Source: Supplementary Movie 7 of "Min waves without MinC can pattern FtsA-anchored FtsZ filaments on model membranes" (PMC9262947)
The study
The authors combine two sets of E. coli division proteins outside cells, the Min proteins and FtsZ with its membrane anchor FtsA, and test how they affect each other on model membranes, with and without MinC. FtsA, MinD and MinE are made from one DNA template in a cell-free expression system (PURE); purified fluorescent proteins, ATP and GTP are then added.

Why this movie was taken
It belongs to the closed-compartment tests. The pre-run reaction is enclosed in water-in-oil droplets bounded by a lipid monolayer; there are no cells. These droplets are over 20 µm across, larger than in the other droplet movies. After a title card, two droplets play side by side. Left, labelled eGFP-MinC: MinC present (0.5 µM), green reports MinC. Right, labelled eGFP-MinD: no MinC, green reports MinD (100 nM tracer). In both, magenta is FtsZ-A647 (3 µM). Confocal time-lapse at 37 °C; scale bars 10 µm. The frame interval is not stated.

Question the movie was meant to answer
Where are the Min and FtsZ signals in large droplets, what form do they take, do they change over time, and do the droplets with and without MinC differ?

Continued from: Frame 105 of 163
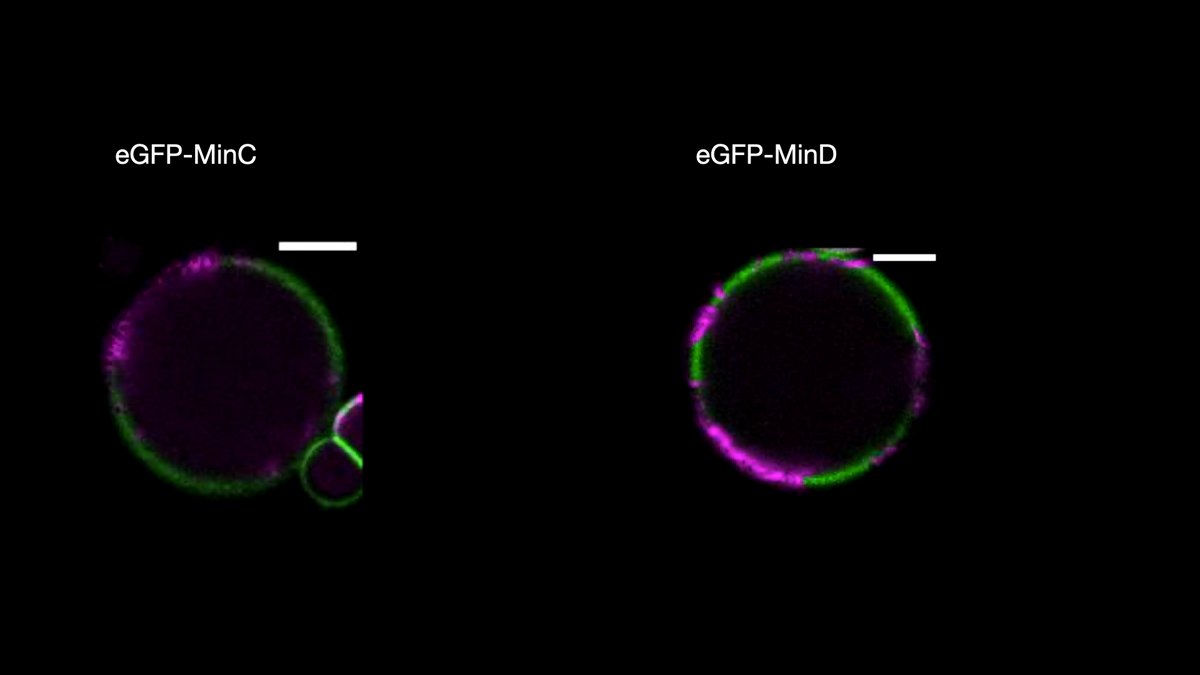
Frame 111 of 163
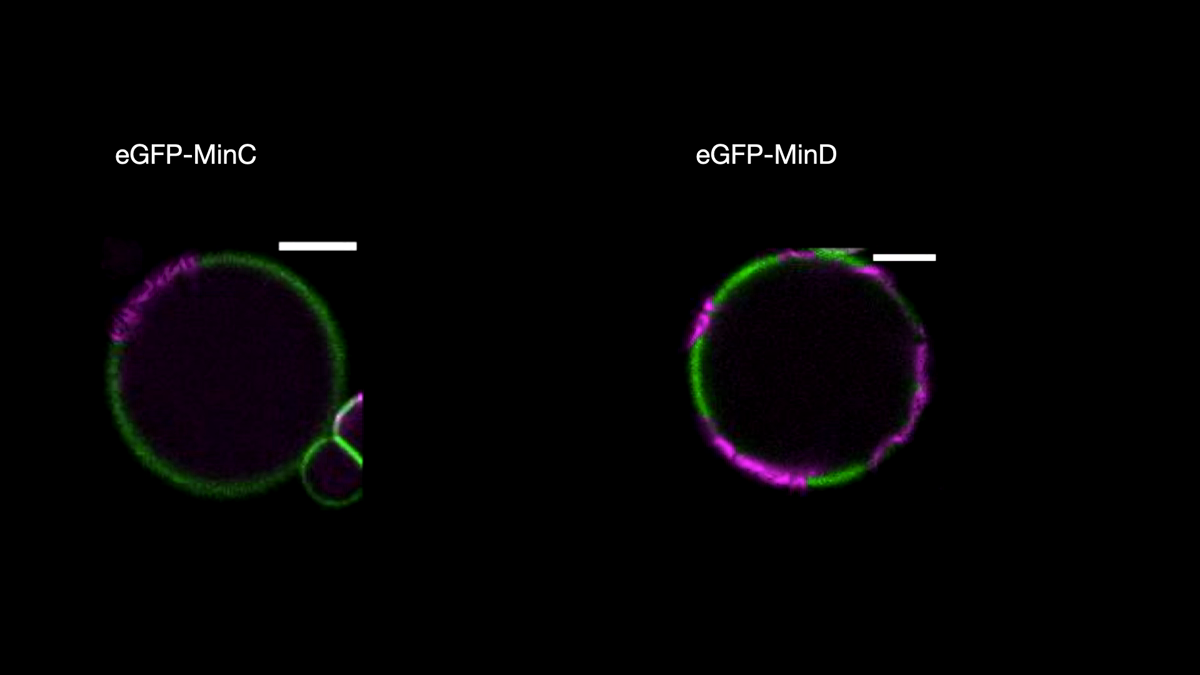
Without MinC, a whole Min zone now detaches, so the fast collapse seen earlier with MinC does not require it, and describing exchange here as merely local was too narrow. The upper-right eGFP-MinD arc thins first at its upper end, then fades along its length, probably through MinE-stimulated ATP hydrolysis. FtsZ begins to appear on its upper stretch only as MinD becomes faint, while the right-hand fragments brighten and join into a long band. This band looks wavy and locally bent inward at the lower right; FtsA-FtsZ bundles may be deforming the monolayer, or part of the network may be lifting off it. MinD meanwhile compresses the upper-left FtsZ patch.

With MinC, Min layers merge beside the neighbouring droplets and FtsZ traces there disappear. The converged FtsZ bands fill in as one filamentous patch, slightly shortened by MinD-MinC advancing at both ends. Min dynamics have thus gathered membrane FtsZ into a single zone, at least in this optical section.

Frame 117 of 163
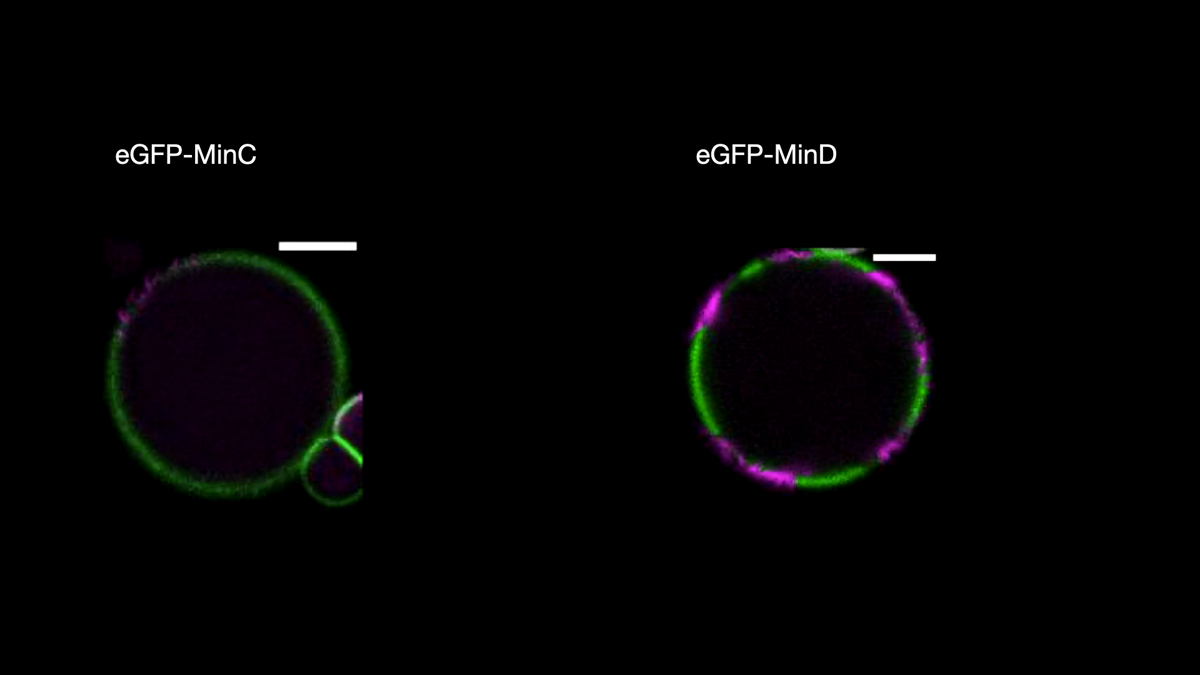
With MinC, MinD-MinC is closing over the last FtsZ zone, returning this optical section almost to the near-continuous Min rim seen at the start. The FtsZ patch dims along its whole length and breaks into sparse fragments, while its ends retreat only slightly. That favours disassembly or detachment throughout the patch, probably by MinD-MinC binding among the filaments, over erosion from its ends alone. Gathering FtsZ into one zone was therefore transient.

Without MinC, MinD also rebinds inside established FtsZ: a new eGFP-MinD arc appears within the right-hand band and brightens, splitting it in two. The upper-left MinD layer retreats from its lower end, and the adjacent FtsZ patch moves into the vacated membrane as MinD advances behind it, so this patch too behaves as a travelling band. The lower patch, which I called persistent, is thinning and fragmenting, with weak MinD at its luminal side. MinD alone thus reproduces much of the cycle, but here FtsZ remains brighter and in several zones.

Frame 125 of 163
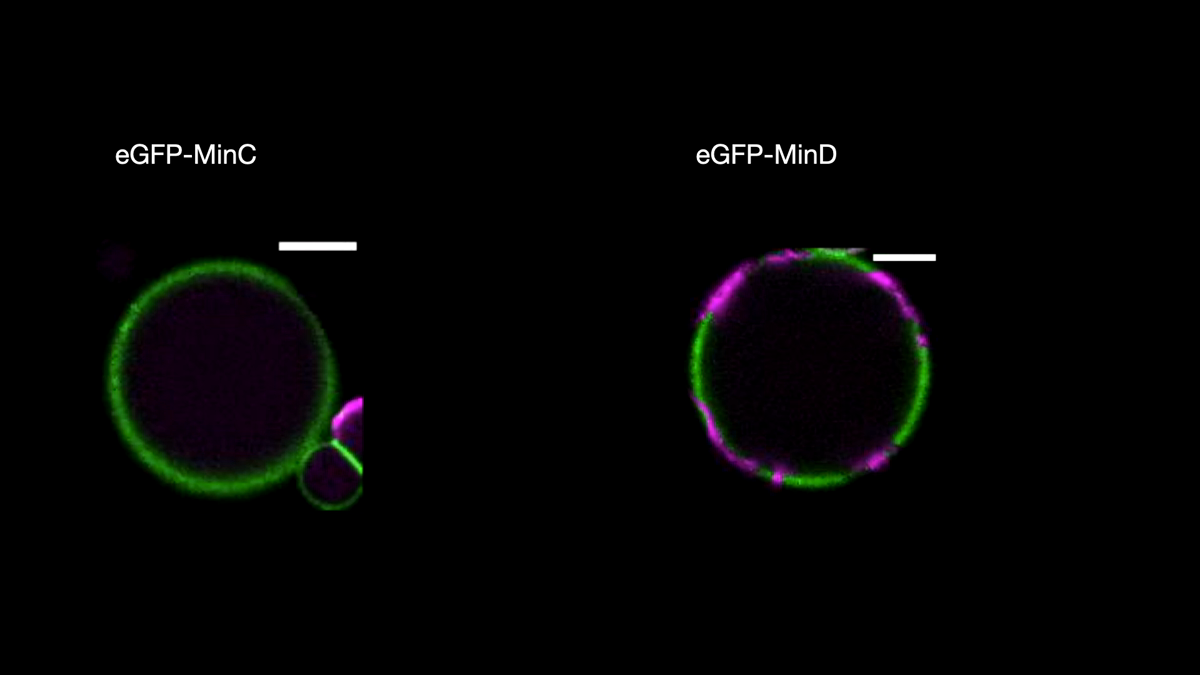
With MinC, MinD-MinC finishes clearing FtsZ from this optical section. The last fragments fade in place while weak eGFP-MinC fills in among them, until the rim is continuous Min, supporting removal throughout the patch. This closed rim is only about two-thirds as bright as the opening one, so MinC may still be accumulating, or bleaching or focus may have dimmed it. In the neighbouring droplet, pale mixed MinC and FtsZ signal had replaced the bright FtsZ cap, so that cap probably responds to Min too. The sudden brightening, size change and return of the cap that follow are the clip starting again from its first image, not biology.

Without MinC, the left MinD arc advances upward over the retreating upper-left FtsZ patch, which itself fills the space left by a vanishing MinD arc. At the lower left, MinD invades the rear of the lower FtsZ patch. The rim there then bends inward and FtsZ appears as a long bright strand along the bend, with MinD on its luminal side. It shows in a single image, so it may be a brief deformation of the monolayer or a bundle swinging through the section rather than a lasting advance of FtsZ. On the right, the newly bound MinD layer expands at both ends. MinD thus relocates FtsZ without visibly clearing it from the rim.

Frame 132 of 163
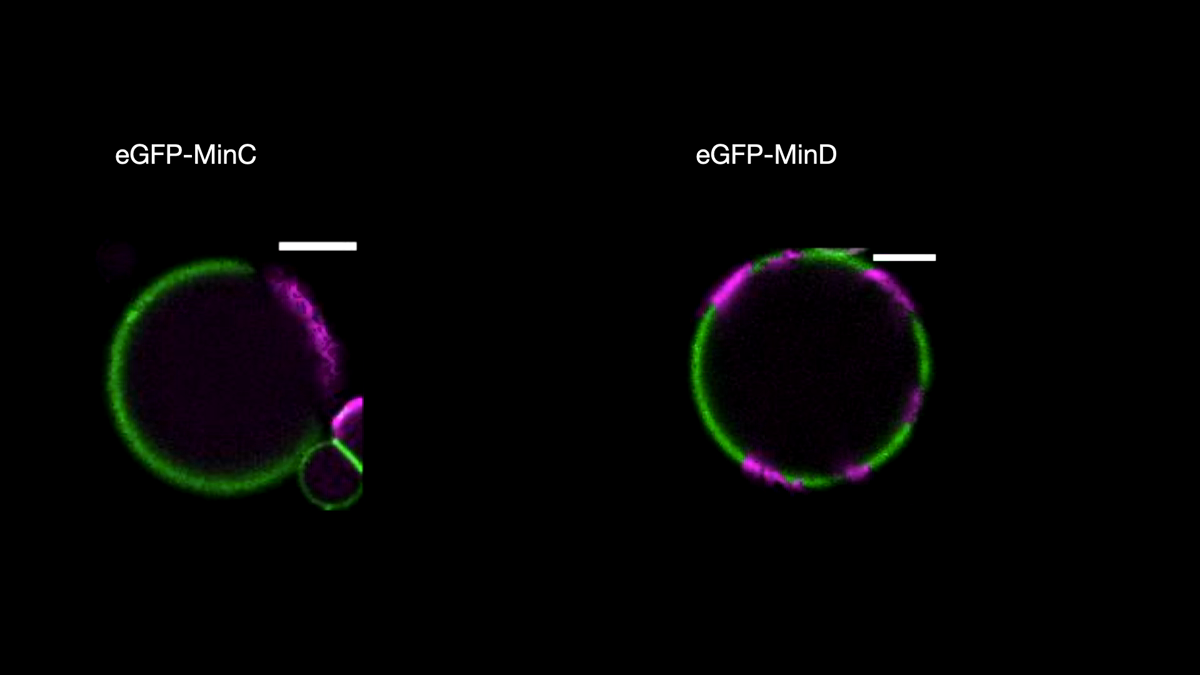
Without MinC, the inward-bent FtsZ strand at the lower left is gone by the next image: the rim is round again and eGFP-MinD covers most of the stretch at its former brightness, so the bend was transient. The Min zone on the right grows outward over FtsZ, then opens from within. eGFP-MinD takes over the fragments above it and spreads downward; FtsZ then appears in the lower part of the arc, where MinD has been lost. This could be an expanding Min ring cut in cross-section: MinE probably releases MinD behind the advancing edges, freeing membrane for FtsZ. At the bottom, MinD advances over the rear of the left-hand FtsZ patch and pushes into the far end of the right-hand one. Both patches shift toward each other as the MinD arc between them shortens. Converging FtsZ bands around a shrinking Min layer therefore do not require MinC either.

With MinC, eGFP-MinC detaches and a filamentous FtsZ mesh fills the gap image for image as in the opening views. This is the replayed clip, so it is neither a second Min cycle nor evidence that the cycle repeats at a fixed site.

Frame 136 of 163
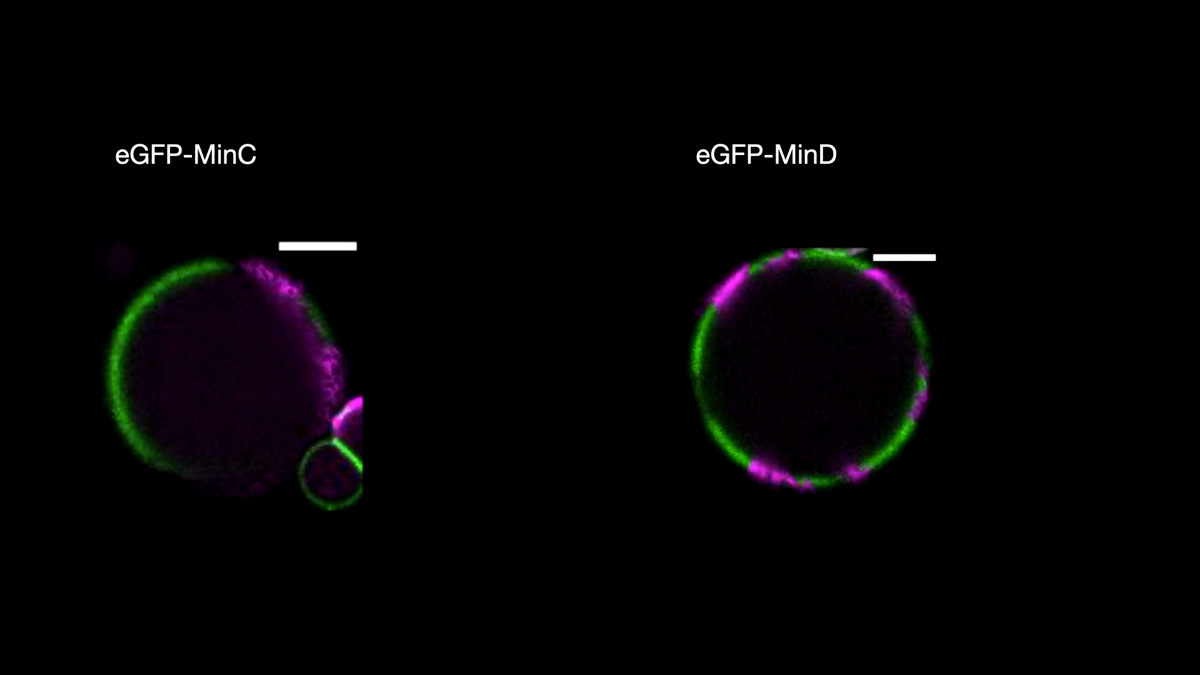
Without MinC, the Min zone on the right keeps opening from within: its eGFP-MinD thins, and the FtsZ below spreads upward into that stretch as a thin, uneven layer, while MinD follows at its rear. This again fits MinE-driven release freeing lipid for FtsA-FtsZ. The long left-hand MinD arc also weakens in its lower middle, with no FtsZ there yet, so release can begin inside a Min layer as well as at its edges. The bottom FtsZ patches still edge closer together, while the upper-left patch barely moves.

With MinC, the replay repeats the known sequence. New eGFP-MinC lies on the membrane side and the FtsZ haze on the luminal side, consistent with displacement off the lipid. The long lower Min arc dims, then is almost lost along its length between successive views, the same abrupt release seen in the first pass.

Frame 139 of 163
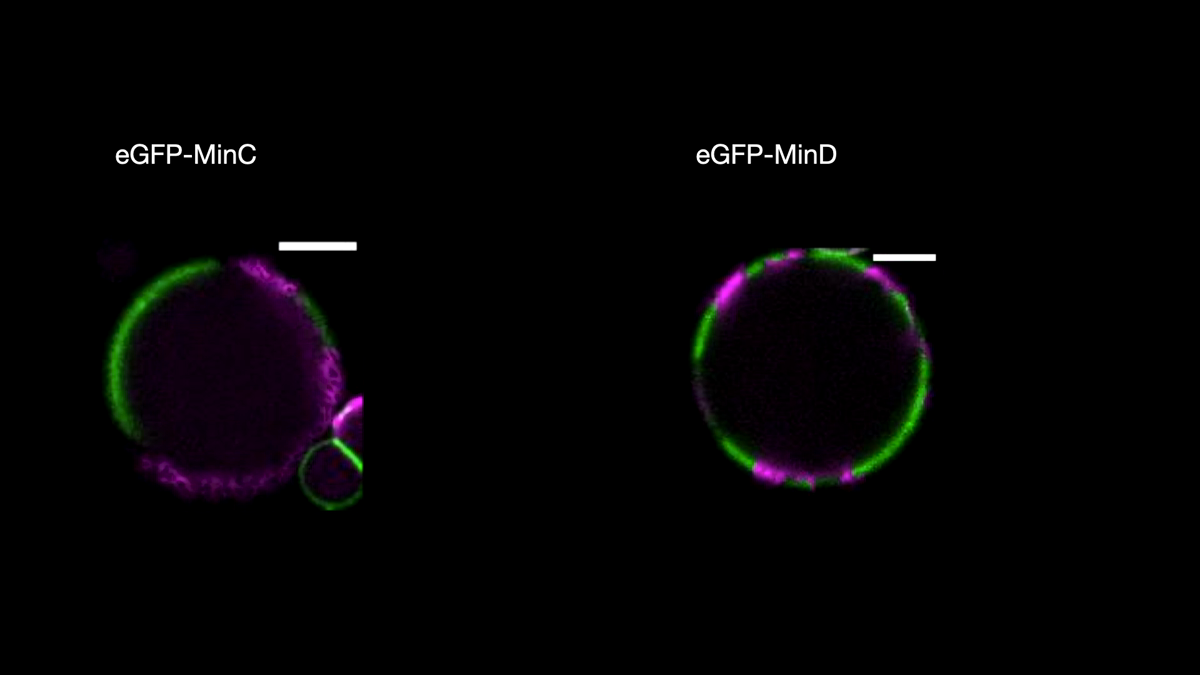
Without MinC, MinD release from within a layer is now followed by FtsZ. The weakened middle of the long left-hand MinD arc opens almost completely, splitting the arc, and faint FtsZ appears there only afterward. This extends the release-then-assembly order to a gap flanked by Min on both sides. On the right, MinD advances over the rear of the travelling FtsZ patch until only weak remnants lie ahead of it. Farther up, pale mixed signal and then a short eGFP-MinD arc appear within the FtsZ band, so MinD is probably rebinding among its filaments. The MinD arc between the bottom FtsZ patches dims to about half, with FtsZ overlapping it.

With MinC, the replay again shows FtsZ filling the vacated lower membrane as a looped mesh while the old Min edge recedes. Bare membrane and complete mesh are consecutive images here, so the jump sets only an upper limit on assembly time and does not prove simultaneous assembly.

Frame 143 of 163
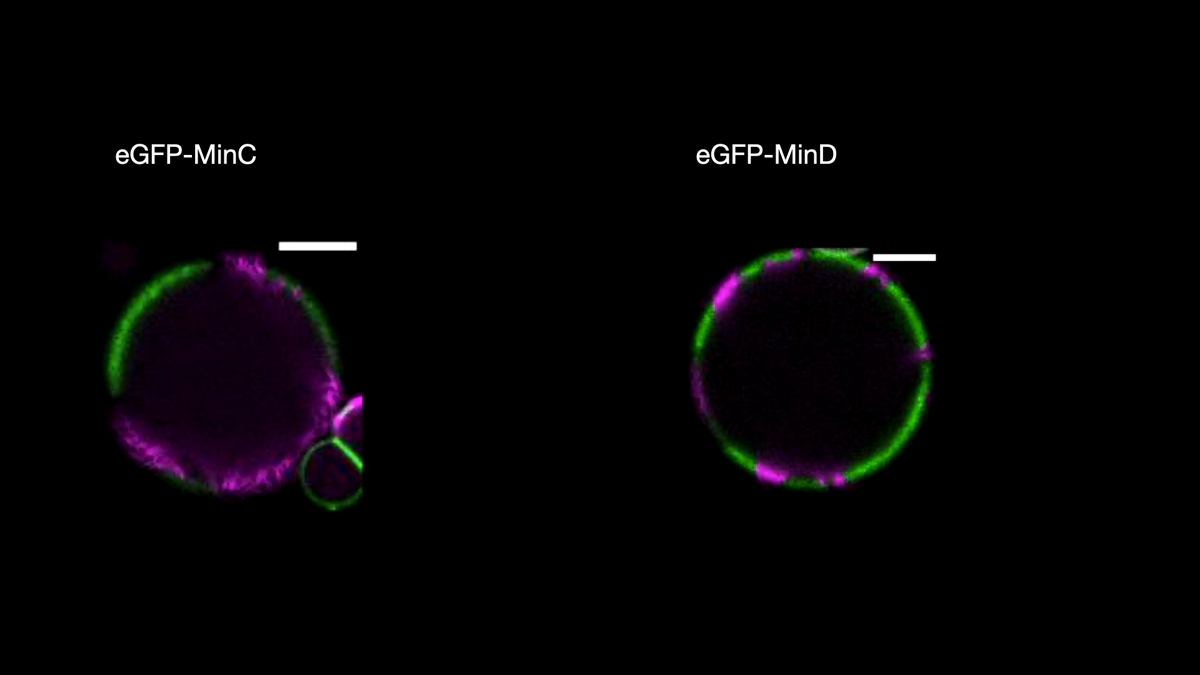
Without MinC, MinD rebinding inside the right-hand FtsZ band becomes a full takeover. The short, pale mixed arc turns into continuous eGFP-MinD that meets the layer advancing from below. Only a narrow FtsZ remnant is left pinched between them, bulging slightly into the lumen, perhaps as bundles squeezed off the lipid. Invasion from within plus advance from the edge can thus clear most of a band without MinC. On the left, the opposite phase proceeds: FtsZ strengthens in the gap MinD vacated, while the upper-left patch hardly moves. MinD between the bottom patches brightens again for one image, so the patches stay separate.

With MinC, the replay shows the lower mesh brightening into bundle-like filaments, then eGFP-MinC appearing on its membrane side near where FtsZ had been brightest, as FtsZ there breaks up. Dense FtsZ therefore does not shield lipid from MinD-MinC. Meanwhile the old Min edge recedes with FtsZ following.

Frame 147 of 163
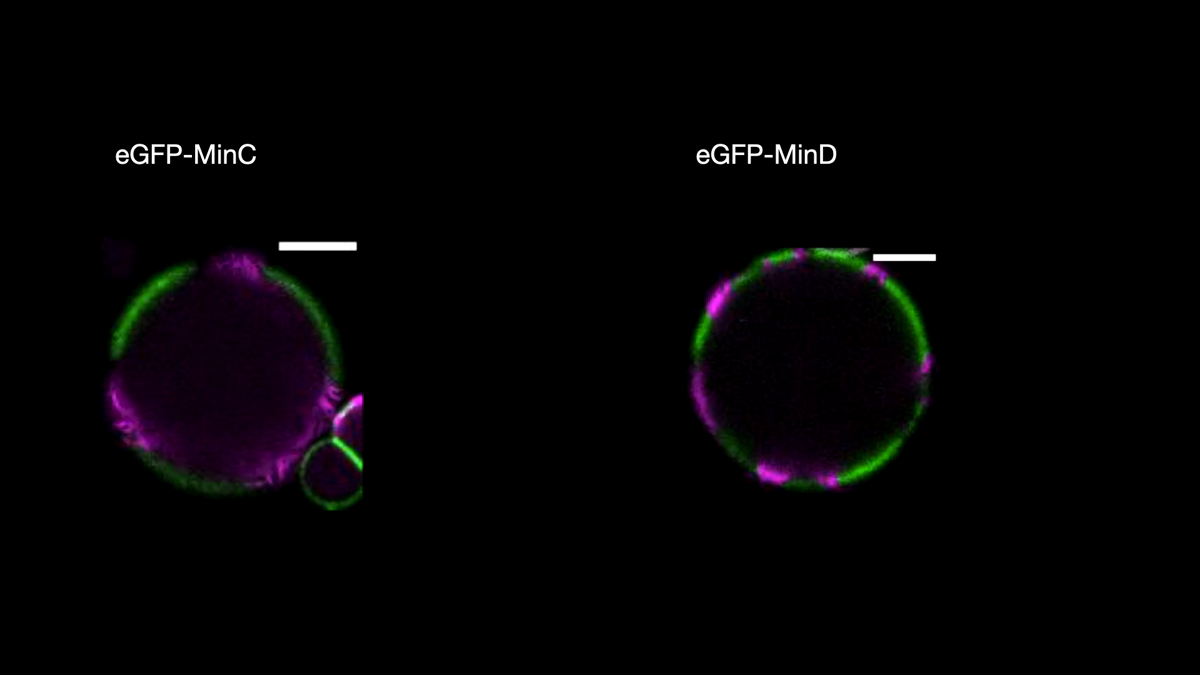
Without MinC, the right-hand FtsZ remnant escapes closure because the Min layer ahead of it lets go. MinD below the pinch thins and then is lost over a stretch. FtsZ shifts down into this opening, with weak spots beyond it, while the upper MinD layer advances behind. The takeover I described there was therefore brief: MinE probably released the lower MinD soon after the layers nearly met, and surviving filaments or luminal FtsZ could supply the new patch. On the left, FtsZ in the central gap brightens and lengthens downward as the MinD below it fades. The upper-left patch also creeps downward with MinD extending behind it, so it is slow rather than fixed.

With MinC, the replay again shows the lower and right-hand Min layers lengthening over FtsZ's rear while the old layer shortens at both ends. The left patch keeps a looped mesh as it advances, with FtsZ haze on the luminal side of the lower layer, consistent with assembly in front and displacement behind.

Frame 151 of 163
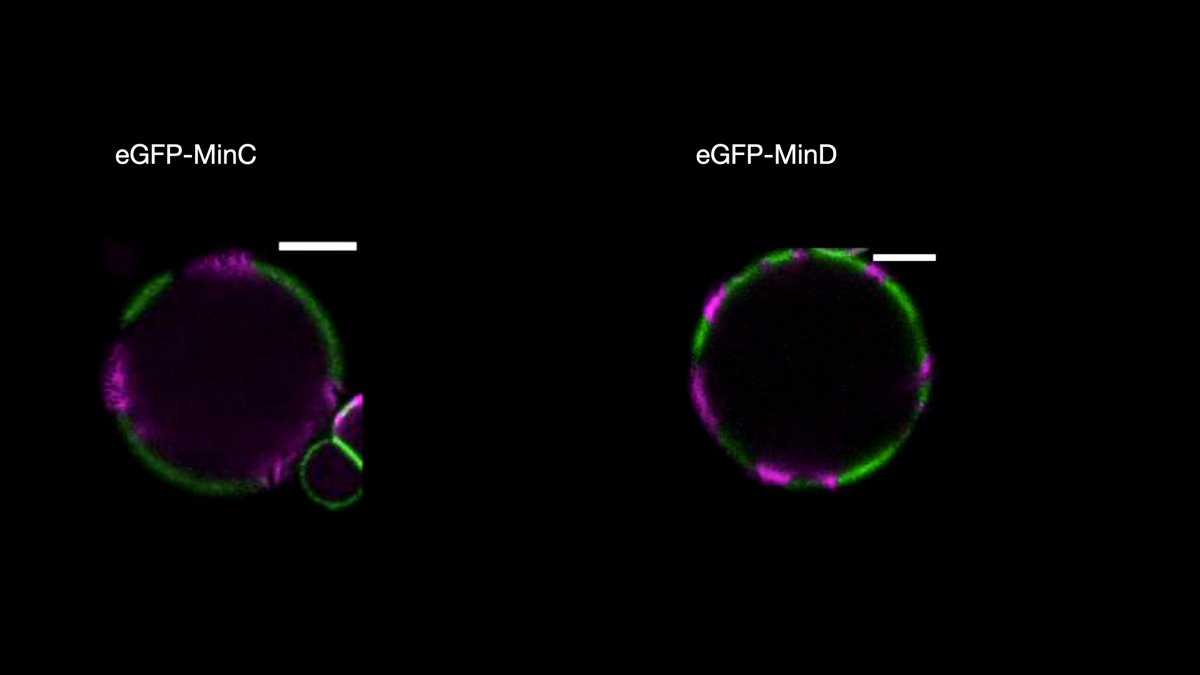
With MinC, the replay returns to two FtsZ bands converging on the shrinking old Min layer, and the asymmetry of each band fits turnover rather than sliding. The top patch spreads toward the old layer with a faint leading end, still behind a dark margin, while its denser rear directly meets the incoming eGFP-MinC. Fresh FtsZ therefore probably assembles on newly vacated lipid as MinD-MinC removes older filaments behind. The left patch advances the same way: eGFP-MinC takes over its rear on the membrane side, leaving FtsZ haze toward the lumen that thins as the layer strengthens. FtsZ beside the neighbouring droplets also weakens.

Without MinC, changes are small. Weak eGFP-MinD returns just below the small right-hand FtsZ patch, in the stretch that had opened, so that opening was brief too and MinD probably rebinds soon after release. The upper-left patch narrows and creeps down slightly; the left-gap and bottom patches hold.

